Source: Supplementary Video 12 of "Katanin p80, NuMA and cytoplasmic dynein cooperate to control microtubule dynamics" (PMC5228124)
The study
The authors ask what katanin p80 (gene KATNB1), which is mutated in people with severe microlissencephaly, does in cell division, neurogenesis and neuronal migration. They use purified proteins, mouse fibroblasts, HeLa cells, mouse embryonic brain, and patient-derived stem cells and brain organoids.

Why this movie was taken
It is the patient half of a pair; the other movie shows wild-type human cells. Neural progenitor cells (NPCs) were derived from induced pluripotent stem cells of a patient with biallelic KATNB1 c.1A>G mutations (p80 lacking amino acids 1-56) and plated on Matrigel-coated dishes. Nuclei are red (H2B-mCherry); cytoplasm is green (TUB GFP). It is a single panel of live cells in 2D culture. The control was filmed for 10 h at 5-min intervals; the interval and length are not restated for this movie, and no clock is printed. Scale bar 20 µm. The paper does not explain the black strip at the right edge.

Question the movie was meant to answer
Do the patient-derived progenitors survive during filming, and does the appearance of their nuclei change, and if so when and where?

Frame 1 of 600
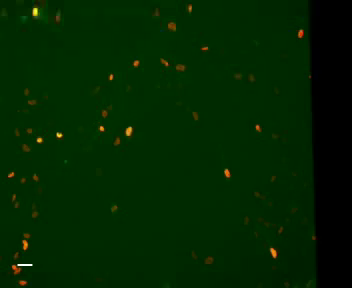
These are neural progenitors, the dividing cells that generate cortical neurons, grown from a patient whose katanin p80 lacks its first 56 amino acids. p80 is the regulatory partner of the microtubule-severing p60 subunit, and in other work it targets katanin to centrosomes (PMC3359970), near the spindle poles that NuMA and dynein focus (PMC8047419). The truncation removes part of the N-terminal WD40 region, so spindle assembly and nuclear movement could suffer, and failed or prolonged mitosis can trigger progenitor death. The movie asks whether these cells survive; H2B-mCherry reports chromatin, so death should appear as nuclei that shrink, brighten and fragment.

At the start, the progenitors are sparse, in loose groups separated by empty Matrigel. Most have a single, smooth, oval nucleus roughly 8–13 µm long, consistent with intact interphase cells. H2B signal varies widely: many nuclei are dim, while a minority are bright, some of them small and compact, and one is notched. Those could be condensed, mitotic or already dying, but could equally be strong expressers, and one frame cannot decide. Tubulin-GFP is too faint to outline most cell bodies or any spindle, so nuclear shape will be the main readout. No widespread fragmentation is evident yet.

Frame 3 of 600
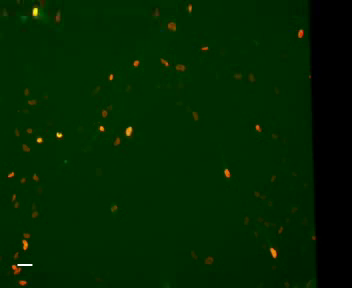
The progenitors hold steady over this interval: no nucleus divides, shrinks, breaks up or disappears, and none moves measurably. The movie has 600 frames, whereas 10 h at 5-min intervals would give only about 120, so these frames may be repeats of one time point. The stillness therefore says little yet about survival or about slow nuclear movement.

The small notched nucleus keeps its shape and brightness. In it and its compact neighbour, H2B and tubulin signals coincide strongly, as expected if the cell has rounded up and drawn its cytoplasm around the chromatin, either in mitosis or early in death. Strong expression or bleed-through between channels could give the same look.

Tubulin-GFP is slightly more useful than I first said: a few bright cells appear to carry a thin, faint process, which would fit the elongated shape of attached neural progenitors. These processes look clearer now probably because the video compression has settled, not because they grew.

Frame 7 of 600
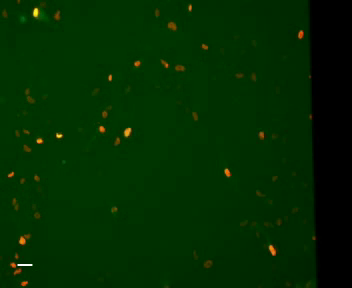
The progenitors are alive and motile: their nuclei shift independently, by different distances and in different directions, so this is cell movement rather than stage drift. One bright nucleus on the sparse right side travels about 10 µm, while the notched nucleus and its compact neighbour barely move. Near the lower left, a long, curved nucleus becomes shorter and broader as it shifts several micrometres, probably by turning or being reshaped as microtubules, dynein and actomyosin pull on it. H2B stays in one mass there, so neither division nor fragmentation is evident.

All of this comes in a single step after identical frames, which confirms that the earlier stillness was frame repetition. If each time point fills five frames, 600 frames would fit 120 time points, matching the control's 10 h at 5-min intervals. The notched nucleus still has its compact crescent shape, which makes it a candidate for early death, but one step cannot exclude mitosis.

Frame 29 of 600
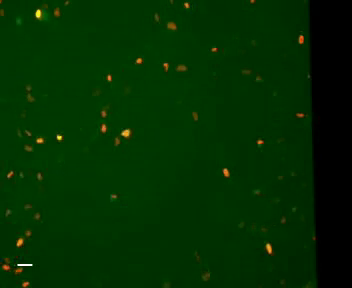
The progenitors keep crawling on the Matrigel, and the truncated p80 has not stopped them from shifting their nuclei. The isolated cell in the empty central area carries its nucleus about 17 µm, another enters from the right margin with its nucleus stretched along its path, and a large bright nucleus near the centre turns from upright to sideways. If the inferred 5-min steps hold, this took roughly 20 min, which is brisk and probably reflects whole-cell migration rather than nuclear movement inside a stationary cell.

In the lower-left group, two touching nuclei separate to nearly 30 µm apart. They could be recent daughters or simply neighbours parting, since no condensed chromosomes or anaphase came first.

The notched nucleus loses its crescent outline and becomes a smaller, compact, bright body. That strengthens the case for early death by chromatin condensation, though it may have rotated; it has not fragmented. Paler H2B in fast-moving dim nuclei is probably compression, not chromatin loss. Overall, survival looks good so far.

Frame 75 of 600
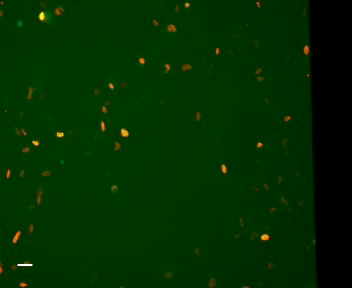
The progenitors are still migrating and reshaping their nuclei, with no clear division or death over about 45 min if steps are 5 min. The isolated central cell turns back and moves about 13 µm toward the lower edge in roughly 15 min, then reverses again and travels about 24 µm the other way. Its H2B now arches over a patch of tubulin-GFP, as if the nucleus were indented by a microtubule-rich cell centre, although rounding before death could look similar.

The notched nucleus, which I read as condensing toward death, broadens again and regains its notch, so rotation or reversible deformation is now more likely. The bright lower-left nucleus elongates, shortens, then stretches again to nearly 20 µm, probably as the cell squeezes forward and its cytoskeleton pulls on it. The bright lower-right nucleus turns sideways and compacts, a shape worth following for mitosis or death.

The close pair at upper right formed when neighbours met, not by division. A small tubulin-GFP spot without detectable H2B persists below the notched nucleus, perhaps a cell fragment.

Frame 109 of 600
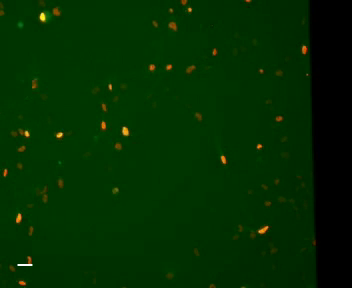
The progenitors stay alive and keep crawling, with no convincing division or death over roughly 35 min at the inferred 5-min steps. Two suspects now look viable: the compact neighbour of the notched nucleus moves about 17 µm into the group above it, mostly in one step, and the lower-right nucleus I flagged for mitosis or death stretches out again.

One bright cell on the sparse right side advances its nucleus about 12 µm, mostly early. As it slows, a faint tubulin-GFP process roughly 30 µm long becomes visible ahead of it, probably a microtubule-filled leading process. The lower-left bright nucleus travels about 25 µm, bending and then shortening, as expected if the cytoskeleton pulls it along unevenly.

The isolated central cell stays near one spot while its H2B changes from arch to bar and back to arch, favouring reversible indentation or rotation over progressive death. The dim long nucleus at lower left resolves into two bodies, probably overlapping cells separating, since no condensed chromosomes preceded it.

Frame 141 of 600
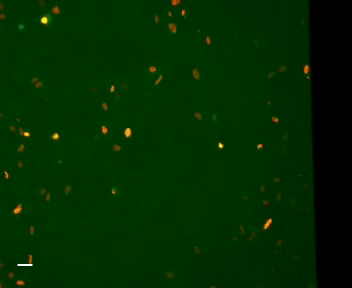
One migrating progenitor abruptly collapses, the strongest candidate for death so far. The bright cell on the sparse right side first follows its leading process, moving its elongated nucleus about 10 µm over roughly 15 min. Then, apparently within one 5-min step, the nucleus jumps about 16 µm forward and becomes a bright body roughly 8 µm across, with H2B and tubulin-GFP coinciding. It stays compact and slips backward, leaving a tubulin-rich patch ahead, probably a remnant of the process. Chromatin condensation with cell retraction fits early apoptosis, but mitotic rounding remains possible because neither fragments nor anaphase is visible.

In the upper-middle pair, one nucleus moves about 20 µm and narrows into a rod in line with a tubulin-GFP process, probably squeezed during migration. The isolated central cell's H2B shrinks to a small spot beside tubulin, weakening my earlier reversible-indentation reading and reviving death as an option. Most other progenitors keep intact nuclei.

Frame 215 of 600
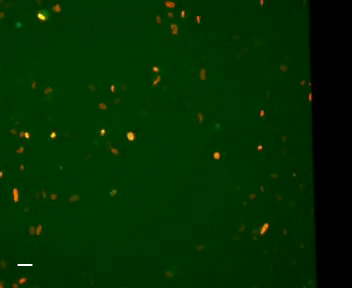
Some patient progenitors keep migrating, but many now barely shift: only about 40% of tracked nuclei move more than 5 µm in this interval, against about three quarters in the wild-type companion movie. A second cell also collapses. The bright cell beside the large central nucleus first narrows, then over roughly 15 min at the inferred 5-min steps its chromatin compacts to about 7 µm with H2B and tubulin-GFP coinciding. It still shows no fragments or anaphase, so early apoptosis or rounding both fit.

The earlier collapsed cell on the sparse right side stays compact for about an hour, then its nucleus swells from roughly 23 to 44 µm² as a single round body, its size before the collapse. This weakens my death reading: reversible rounding fits, though late swelling of a dying cell is possible. The isolated central cell's small H2B spot spreads out again and dims at its peak without losing total signal, which favours reversible compaction over death.

At upper left, the nucleus turns within its tubulin-rich cytoplasm but stays about 9–11 µm long, as at the start, so this is probably an off-centre interphase nucleus, not a metaphase plate. At lower left, a rod-shaped nucleus travels nearly 40 µm, largely in a late burst, and joins a neighbour, so that pair did not arise by division.

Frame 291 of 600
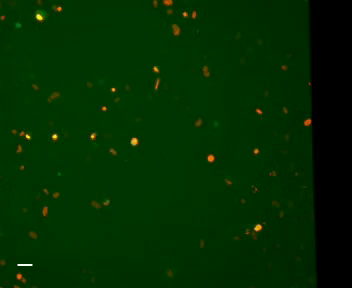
The patient progenitors are now dying: this interval gives the first convincing apoptosis. In the crowded lower-right area, from about 3.8 h (near frame 230) at the inferred 5-min steps, two dim oval nuclei collapse one after the other. Each shrinks from about 30–35 to 11–16 µm² and brightens within about 5–10 min, then breaks into a cluster of specks roughly 35 min later. In other cells, caspases activate nucleases and dismantle the lamina to produce this sequence, and division would not leave scattered fragments. A third nucleus, beside the bright elongated one below them, condenses and breaks into specks too, while that bright nucleus rounds up.

Compaction extends elsewhere: one nucleus in the middle-left group falls from about 11 to 7 µm, and others at upper left and along the lower edge also condense, probably early apoptosis though still unfragmented.

The right-side cell stays round and nearly still, but its nucleus remains expanded at about 52 µm², so its chromatin collapse was reversed even though the cell has not respread. The upper-left nucleus keeps its place at the edge of its tubulin-rich cytoplasm. The isolated central cell moves about 14 µm with its H2B intact, so it is probably alive.

The bright lower-left migrator leaves the field, so its disappearance is not death.

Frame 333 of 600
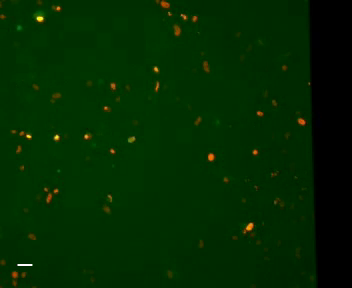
Apoptosis spreads in the lower-right group, while other suspects recover. A third dim oval nucleus there, set among the earlier two, holds its shape at first, then halves in area and brightens in about 10 min at the inferred 5-min steps. It breaks into specks soon after, repeating the earlier shrink-then-fragment sequence. Its dying neighbours stay as scattered specks, so their chromatin breakdown looks irreversible.

The bright cell below them, which I listed with the dying cells, instead lengthens again in one abrupt step, with faint tubulin-GFP spreading around it. Two compact nuclei in the middle-left group also lengthen, so compaction alone does not mean death here.

Next to that group, the large, round, bright nucleus collapses: it narrows within about 15 min and loses roughly 60% of its total H2B signal within about half an hour, while about half its tubulin-GFP signal persists. Rotation alone would not remove signal, so the nucleus is probably breaking down, though a focus shift could contribute.

The rest of the culture is slowing. Only about a quarter of tracked nuclei shift more than 5 µm in this interval, against about three quarters in the wild-type companion movie, so many cells that have not fragmented have nevertheless stopped crawling. The upper-left nucleus stays whole and intact.

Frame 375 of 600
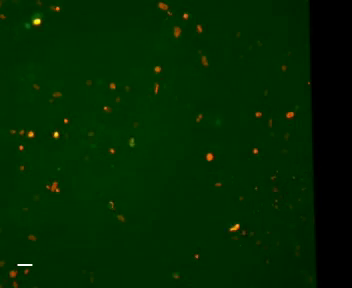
Chromatin collapse reaches another part of the patient culture, and most progenitors have nearly stopped: only about a quarter of tracked nuclei shift more than 5 µm in 40 min, against about three quarters in the wild-type companion movie. Near the lower edge, a dim oval nucleus about 12 µm long keeps its shape at first, then condenses within about 5–10 min at the inferred steps to a brighter H2B body about 5 µm across. It matches the condensation before fragmentation in the lower-right group, so early apoptosis is likely, but it has not yet broken up. In the left group a dim oval nucleus also compacts and brightens. The lower-right debris stays scattered, with no nucleus reforming.

The bright cell beside that debris clearly survives, moving nearly 20 µm away and bending its nucleus late. The compact upper nucleus of the upper-middle pair and one in the middle-left group each broaden to about 9–10 µm, again showing reversible compaction. The compact body left by the collapse beside the large central nucleus travels about 33 µm, leaving a dim neighbour behind. It has not divided; either the compacted cell still crawls or it is being carried.

The large nucleus that was losing H2B fades further, which supports its breakdown over a brief focus shift.

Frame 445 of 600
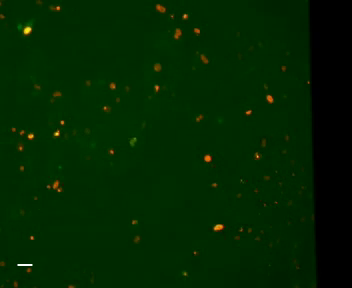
A bright, already rounded cell to the right of the large round nucleus on the sparse right side breaks up its chromatin, while only about a quarter of the progenitors still move appreciably. Its single compact mass holds for roughly 25 min at the inferred 5-min steps, then shrinks and brightens with H2B and tubulin-GFP coinciding. For about 15–20 min it forms a narrow bar about 7 µm long in a faint round body, then becomes irregular bright specks. Apoptotic fragmentation fits, but so does a disordered mitosis, because the bar resembles a metaphase plate and total H2B signal does not fall.

At lower left, a dim oval nucleus about 12 µm long stays intact for over half an hour, then condenses within about 5–10 min to a bright body near 5 µm. A tubulin-rich cell at the lower edge compacts similarly; neither fragments yet, and nor does the one condensed there earlier.

A few cells migrate well. The upper-left cell advances by about 18 µm, its smooth oval nucleus trailing a tubulin-rich process. The survivor beside the debris moves about 20 µm farther away, and a large right-side nucleus about 33 µm, so truncated p80 does not block nuclear transport in every cell.

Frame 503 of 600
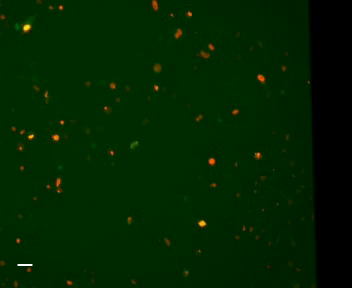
The patient progenitors are mostly still: under a third of tracked nuclei shift more than 5 µm in roughly an hour at the inferred steps, against nearly nine in ten in the wild-type companion movie, and no completed division is visible. The rounded cell whose chromatin broke up stays a cluster of bright specks. A dim elongated neighbour moves about 15 µm into it within about 15–20 min and can no longer be told apart. Total H2B signal there stays steady, so chromatin has not been lost; the neighbour may be touching, covering or engulfing the specks.

The condensed nucleus at the lower edge dims and turns ragged in the last 10 min or so, probably early fragmentation. The condensed lower-left body stays whole but abruptly shifts about 15 µm, so it is either a loosened dying cell or still alive. In the left group, small compact nuclei hold their places, as expected of dead or arrested cells.

Migration persists in a minority: a dim lower nucleus speeds up and covers about 40 µm, and an upper nucleus jumps late to join a neighbour. The survivor near the debris advances about 20 µm, shortening as it goes, while the upper-left cell nearly stalls.

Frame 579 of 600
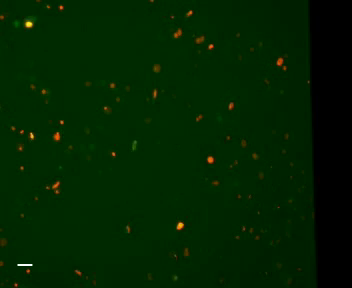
Only a minority of the patient progenitors still move: about a quarter of tracked nuclei shift more than 5 µm over roughly 75 min at the inferred 5-min steps, against more than nine in ten in the wild-type companion movie. No nucleus newly fragments, but most nuclei on the left and at lower right remain small, compact and nearly still, so they are probably dying, dead or arrested.

Beside the large round nucleus, the cluster of bright specks loses its compact form within about 25 min, then separates into two dim oval nuclei and one small H2B body. The absorbed neighbour therefore probably survived. The three bodies together hold about as much H2B as the rounded cell and its neighbour did before merging, so condensed chromatin seems to have spread out rather than been destroyed. A late, uneven exit from mitosis is possible, weakening apoptosis there, though an overlapping cell could supply the second oval.

The ragged lower body shifts about 30 µm as a dim nucleus passes it the other way, perhaps as detached debris displaced by that cell. The condensed lower-left body moves rapidly to the margin, where a broader, dimmer nucleus soon appears: either it respread or another cell entered.

The survivor near the debris advances nearly 30 µm before its nucleus turns upright, and the large right-side nucleus covers about 30 µm, so p80 truncation still permits nuclear movement in some cells.

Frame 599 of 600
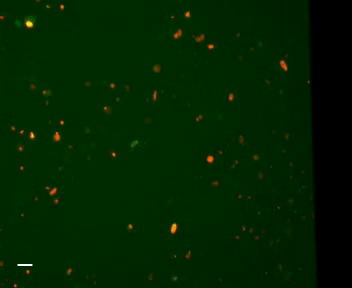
The patient progenitors end the sequence mostly small-nucleused and still, with no new nuclear fragmentation or division over the last 15–20 min at the inferred 5-min steps. About one tracked nucleus in ten shifts more than 5 µm, against nearly half in the wild-type companion movie over the same interval. One right-side nucleus advances steadily by about 12 µm. The bright lower-centre migrator moves about 9 µm and stretches to roughly 15 µm in its last step, probably because the cytoskeleton pulls its nucleus forward. The lower-left pair shifts together while its gap widens slightly.

The isolated cell that once sat in the empty centre, now lower down, shortens its nucleus from an upright crescent to a compact body, but its earlier reversals make this weak evidence of death. The cell that had the large central nucleus is a lobed, ragged tubulin-GFP body with only about 15% of its former H2B, and it has stayed in place; it is probably dead. The dim nucleus at the left margin vanishes in one step, probably leaving the field, so its fate stays unresolved.

Across the movie, fragmentation is convincing mainly in the lower-right group, whose specks persist, but loss of movement and nuclear shrinkage reach most of the field. A few cells with truncated p80 survive and move for the whole period.

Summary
Human neural progenitors lacking the first 56 amino acids of katanin p80 crawl on Matrigel at first, while microtubules, motors and actomyosin probably pull and reshape their nuclei. Times assume that each time point fills five frames and lasts 5 min, about 10 h in all; the wild-type companion movie has the same 600 frames and a stated 10 h. Early on, most nuclei are smooth ovals. From about 2.1 h (frame 130), single bright cells round up and their chromatin compacts. At about 3.8–5.5 h, dim lower-right nuclei condense within 5–15 min and then break into specks, the clearest apoptosis. Condensation then appears near the lower edge and at left.

The culture also slows and its nuclei shrink. Median distance covered in an hour falls from about 7 µm in the first hour to about 2 µm from the fifth hour onward, while wild-type cells stay near 13–16 µm. Median nuclear area (counting fragments) falls from about 33 to 20 µm² from about 4 h onward, but does not fall in wild type. A minority still migrate well: the bright lower-right cell ends roughly 130 µm from its start, with its nucleus intact. No division is convincing.

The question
Some progenitors survive, but many probably do not. Nuclear appearance changes clearly: about 30% of H2B bodies are shorter than 7 µm in frames 1–200, and about 70% by frames 445–599. Collapse begins in isolated cells around frames 130–215, definite fragmentation follows in the lower-right group by frames 265–333, and condensation later reaches the lower edge and left side. The change is uneven, because intact migrating nuclei persist to frame 599. I cannot give a death rate: some compact nuclei re-expanded, some cells left the field, and no death marker was used. The wild-type movie shows no comparable shrinkage or slowing, and has fewer cells, so sparse plating does not explain the loss. One field per genotype cannot exclude unequal light dose or clonal differences.

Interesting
1. No division is convincing in either movie, but one patient cell deserves attention. Its small bright nucleus stays condensed and nearly still for about 6 h, forms a bar, breaks into specks, and later gives way to dim oval nuclei plus a small body with little loss of H2B. The paper reports prolonged prophase in patient stem cells, so this could be a long, disordered mitosis; an overlapping neighbour or apoptosis remains possible. Confidence is low. A FUCCI reporter and spindle imaging at higher magnification would test it.

2. Chromatin compaction is sometimes reversible: one nucleus shrank from about 45 to 23 µm², stayed so for over an hour, then re-expanded to about 52 µm². Such nuclei may be squeezed by the cytoskeleton, or be in stressed cells that recover. Confidence is moderate, since rotation or focus could mimic it. Three-dimensional imaging with a caspase-3/7 reporter and lamin staining would separate these options.

3. Patient cells are slower than wild type already in the first hour, before clear apoptosis, so reduced movement may be a direct effect of p80 truncation or an early sign of failing health. Fragmentation then clusters in the dim lower-right group, while a bright neighbour escapes. Confidence is moderate for the slowing and low for the clustering. Replicate fields, matched light dose, caspase inhibition and p80 rescue would test both.

